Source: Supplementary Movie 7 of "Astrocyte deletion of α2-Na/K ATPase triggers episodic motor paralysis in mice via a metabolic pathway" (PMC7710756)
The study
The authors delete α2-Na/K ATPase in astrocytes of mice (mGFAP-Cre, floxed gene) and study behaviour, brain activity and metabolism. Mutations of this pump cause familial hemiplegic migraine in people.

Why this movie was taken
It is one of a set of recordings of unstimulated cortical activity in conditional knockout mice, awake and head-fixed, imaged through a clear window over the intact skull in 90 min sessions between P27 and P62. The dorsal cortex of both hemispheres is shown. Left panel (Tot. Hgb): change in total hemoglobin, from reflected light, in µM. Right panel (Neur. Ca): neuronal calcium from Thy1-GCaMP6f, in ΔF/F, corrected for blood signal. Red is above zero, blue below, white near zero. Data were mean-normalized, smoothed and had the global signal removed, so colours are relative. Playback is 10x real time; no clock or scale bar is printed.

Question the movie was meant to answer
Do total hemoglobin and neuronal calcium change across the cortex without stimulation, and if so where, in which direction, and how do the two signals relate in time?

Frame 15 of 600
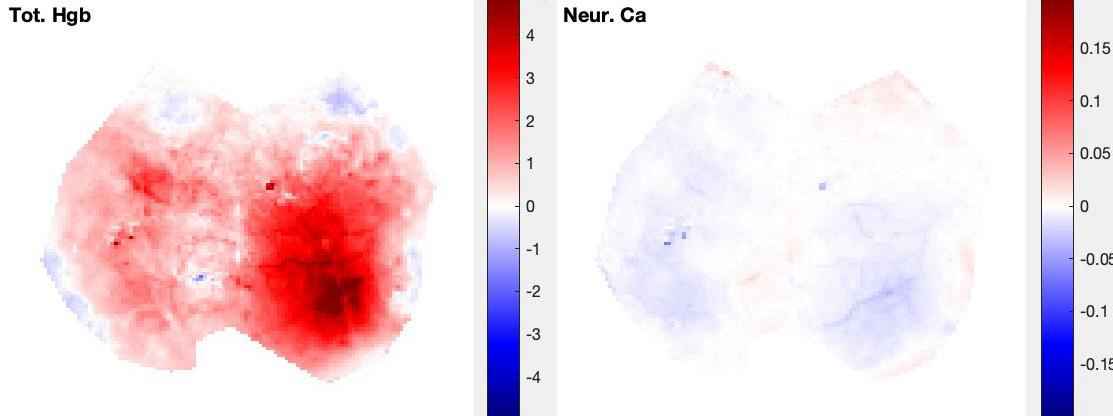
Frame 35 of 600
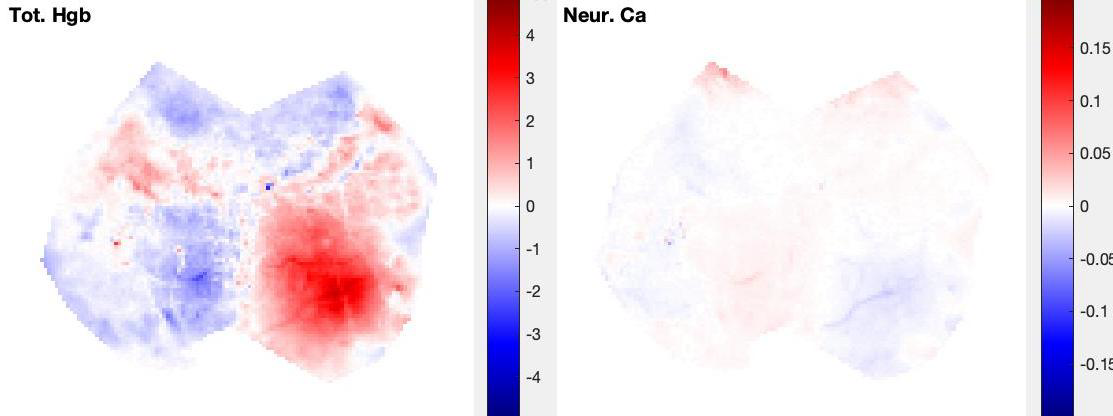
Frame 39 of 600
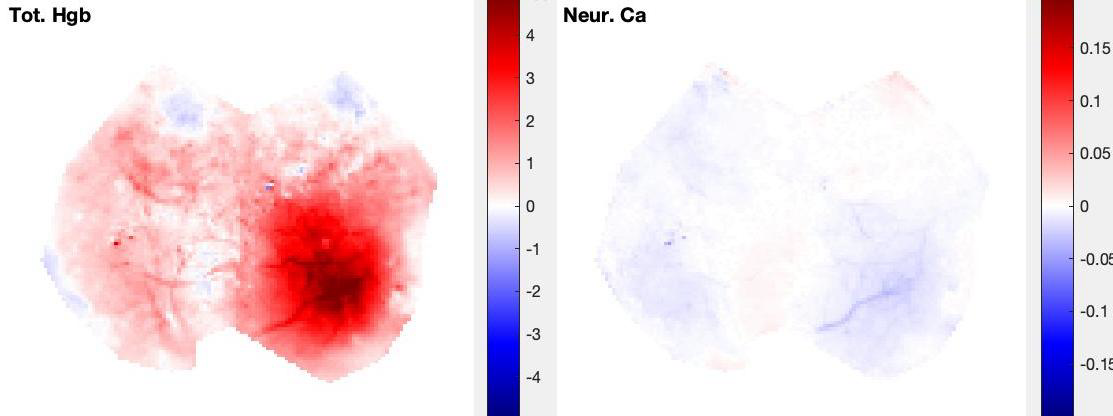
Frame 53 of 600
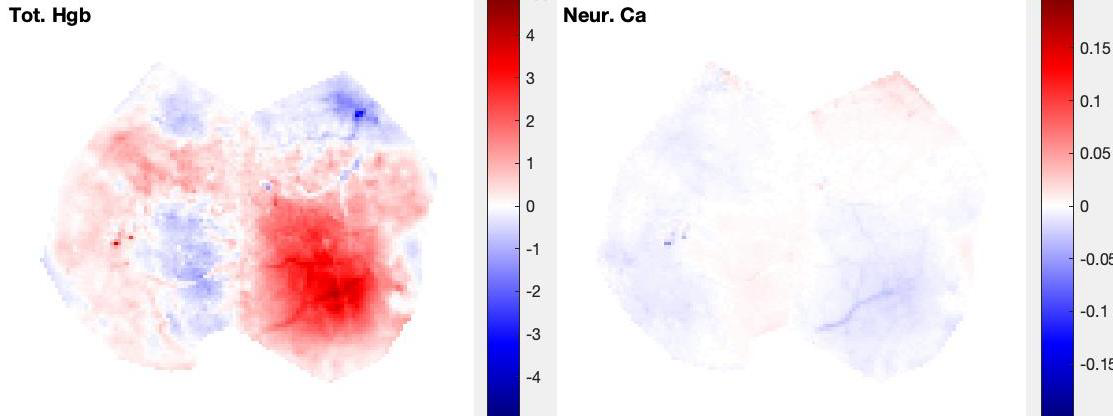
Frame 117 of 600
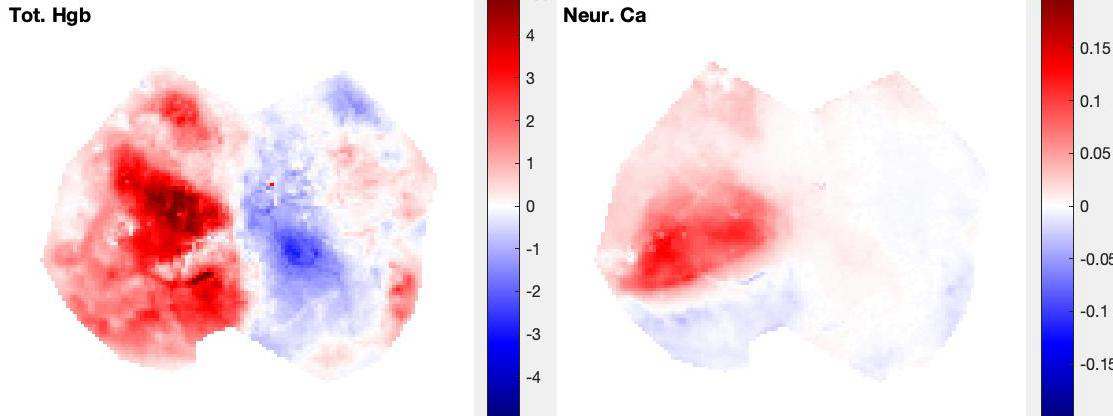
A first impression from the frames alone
Abrupt bilateral blood drain and end of the engorgement just before wave onset. An engorgement lasting more than 75 frames collapses by almost 5 µM in frames 78–81, with posterior vessels draining on both sides, and the calcium wave appears about three frames later at the opposite frontal pole. A shared arousal, motor or vasoconstrictor event might tip a susceptible site into depolarization. Coincidence is equally possible from one event, and similar abrupt drains later (near frames 274 and 325) produce no wave.

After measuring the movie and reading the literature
Sudden blood drop beside a brain wave's start
In one mouse lacking an astrocyte ion pump, blood content over the back of both brain halves fell sharply within about three seconds, just before a spontaneous spreading wave became visible at the front of the left half; this is one event, it did not clearly repeat at the two other wave starts that could be checked, and nothing shows that the drop set off the wave.

First, what could not be tested: no arousal or movement record exists for this movie, the raw data are unavailable, cortex beyond the frontal window edge was not imaged, and only two other wave onsets could be examined. Neither clearly repeats the finding (0 of 2).

What is seen is one event in one mouse. The right posterior cortex holds excess blood for the first 77 s and then loses it abruptly. Right posterior hemoglobin falls from 2.7 to -2.7 µM between seconds 76 and 81, and left posterior cortex falls by about 2.6 µM over four seconds. Posterior regions reach half their drop within about half a second of each other, so this is near-synchronous and not a travelling wave. It partly rebounds within five seconds, but the right side does not regain its former level during the wave: the median goes from about 3 to about -1 µM. The first reader's observation is correct, except that the engorgement is mainly right-sided and already slowly declining, and the later drains named for comparison are two to four times smaller on the right.

The calcium wave becomes visible at the left frontal pole at about the same time. After removing fluctuation shared with the right pole, calcium leaves baseline at 81-84 s, two to five seconds after the middle of the drain. The earliest calcium lies at the window edge, so the wave may have started earlier, out of view, and the order is uncertain.

Whether the drain triggers the wave cannot be told, and the counts lean against it. Of four bilateral drops above 1 µM before the wave, one is followed by onset within ten seconds; the drop at 12 s (-2.4/-2.1 µM) is not. The frontal site shows no clear blood loss. Movie 9 shows a bilateral step up near onset, and Movie 11 only a modest dip eight to ten seconds earlier. For the trigger: this is the largest drop in the movie, and its placement within five seconds has about a 1% chance, though chosen afterwards.

The most likely reading is an ordinary arousal or awakening. Head-fixed mice fall asleep during imaging with large hemoglobin increases, and arterioles constrict on waking. This is inference, and the one-sided engorgement fits it poorly. Posterior calcium mirrors hemoglobin at zero lag (r = -0.95) and is best read as residual blood signal.

The paper displays the wave from 80 s (Supplementary Fig. 7c) without describing the drain in the text read; Supplementary Fig. 8 was read as text only.

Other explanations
1. Pure coincidence between an ordinary drain and the wave: included in the 60%. At the whole-movie rate (16 drops in 600 s) there is about 12% chance of one within 5 s before onset and 23% within 10 s; at the pre-wave rate (4 in 83 s) about 21% and 38% (my arithmetic). Against: the single largest drop landing within 5 s has about 1% chance, though it was picked after seeing the wave.
2. Reverse order: the wave began earlier outside the window and provoked the drain or arousal; about 20%. For: calcium first appears at the window edge and traces to 81-83 s, close to the drain. Against: no signal outside the window; drain is largest in the opposite, posterior cortex.
3. Trigger: the arousal or constriction tips a susceptible frontal site into depolarization; about 10%. For: order and closeness. Against: 0 of 2 other onsets clearly repeat it and Movie 9 shows the opposite sign; f12 drains on both sides without a wave; the left frontal pole itself shows no clear drop (median left-front drop 0.6 µM; -0.3 to +0.6 µM at f78-82).
4. Motion or processing artefact; about 10% as main cause. For: both frontal poles flicker with the event and regression can create opposite-sign regions; raw data are not available and image shift was not measured. Against: smooth over 3-4 frames, broad, with a lasting baseline change; frontal-pole flicker correlates weakly with posterior Hgb (|r| 0.09-0.27). Although Methods state global regression, mean Hgb over the brain is not zero (-1.9 to +1.5 µM).

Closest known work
Nearest opened: PMC7758068 (passages only): head-fixed mice fall asleep often; [HbT] rises strongly in NREM and REM. Same: sustained high Hgb in head-fixed mice; differs: two small windows, no depolarization wave. PMC9941497 (opened, passages): arterioles constrict on waking and microarousal. Same: constriction at a state change; differs: two-photon, naturally sleeping mice, no spontaneous wave. PMC7710756 (source, opened): same wave, no comment on the drain in passages read. PMC9259535 (search listing only, not opened): hypoperfusion and spreading depolarization in rats with carotid occlusion; differs: real ischemia. PMC10445687 (search listing only): spontaneous spreading depolarizations in Scn1a-deficient mice. What is left as new: only the close timing of one bilateral drop with one spontaneous wave. My eight searches found no paper reporting that, but they were few and match titles and abstracts only.

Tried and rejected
Tests the trigger claim needs: (a) enrichment of drains before many onsets: only two other onsets testable, 0 of 2 clear, came out against; (b) arousal, pupil, whisker or EEG record: none in this movie, cannot be run; (c) unregressed raw data: not available; (d) imaging beyond the frontal edge to fix true onset: not available; (e) control mice: no movie listed.
Rejected: travelling front as cause of the drain, half-drop times span about 0.5 s between posterior regions. Repeated frames: none. Saturation: 0.2% of pixels. Posterior neuronal activation during the drain: not accepted, calcium mirrors Hgb at zero lag. Uniqueness of pattern: 43 template matches above 0.6, but this match ignores size and had no noise null.
Not done: frame-to-frame image shift was not measured. One plotting script failed and was rerun.

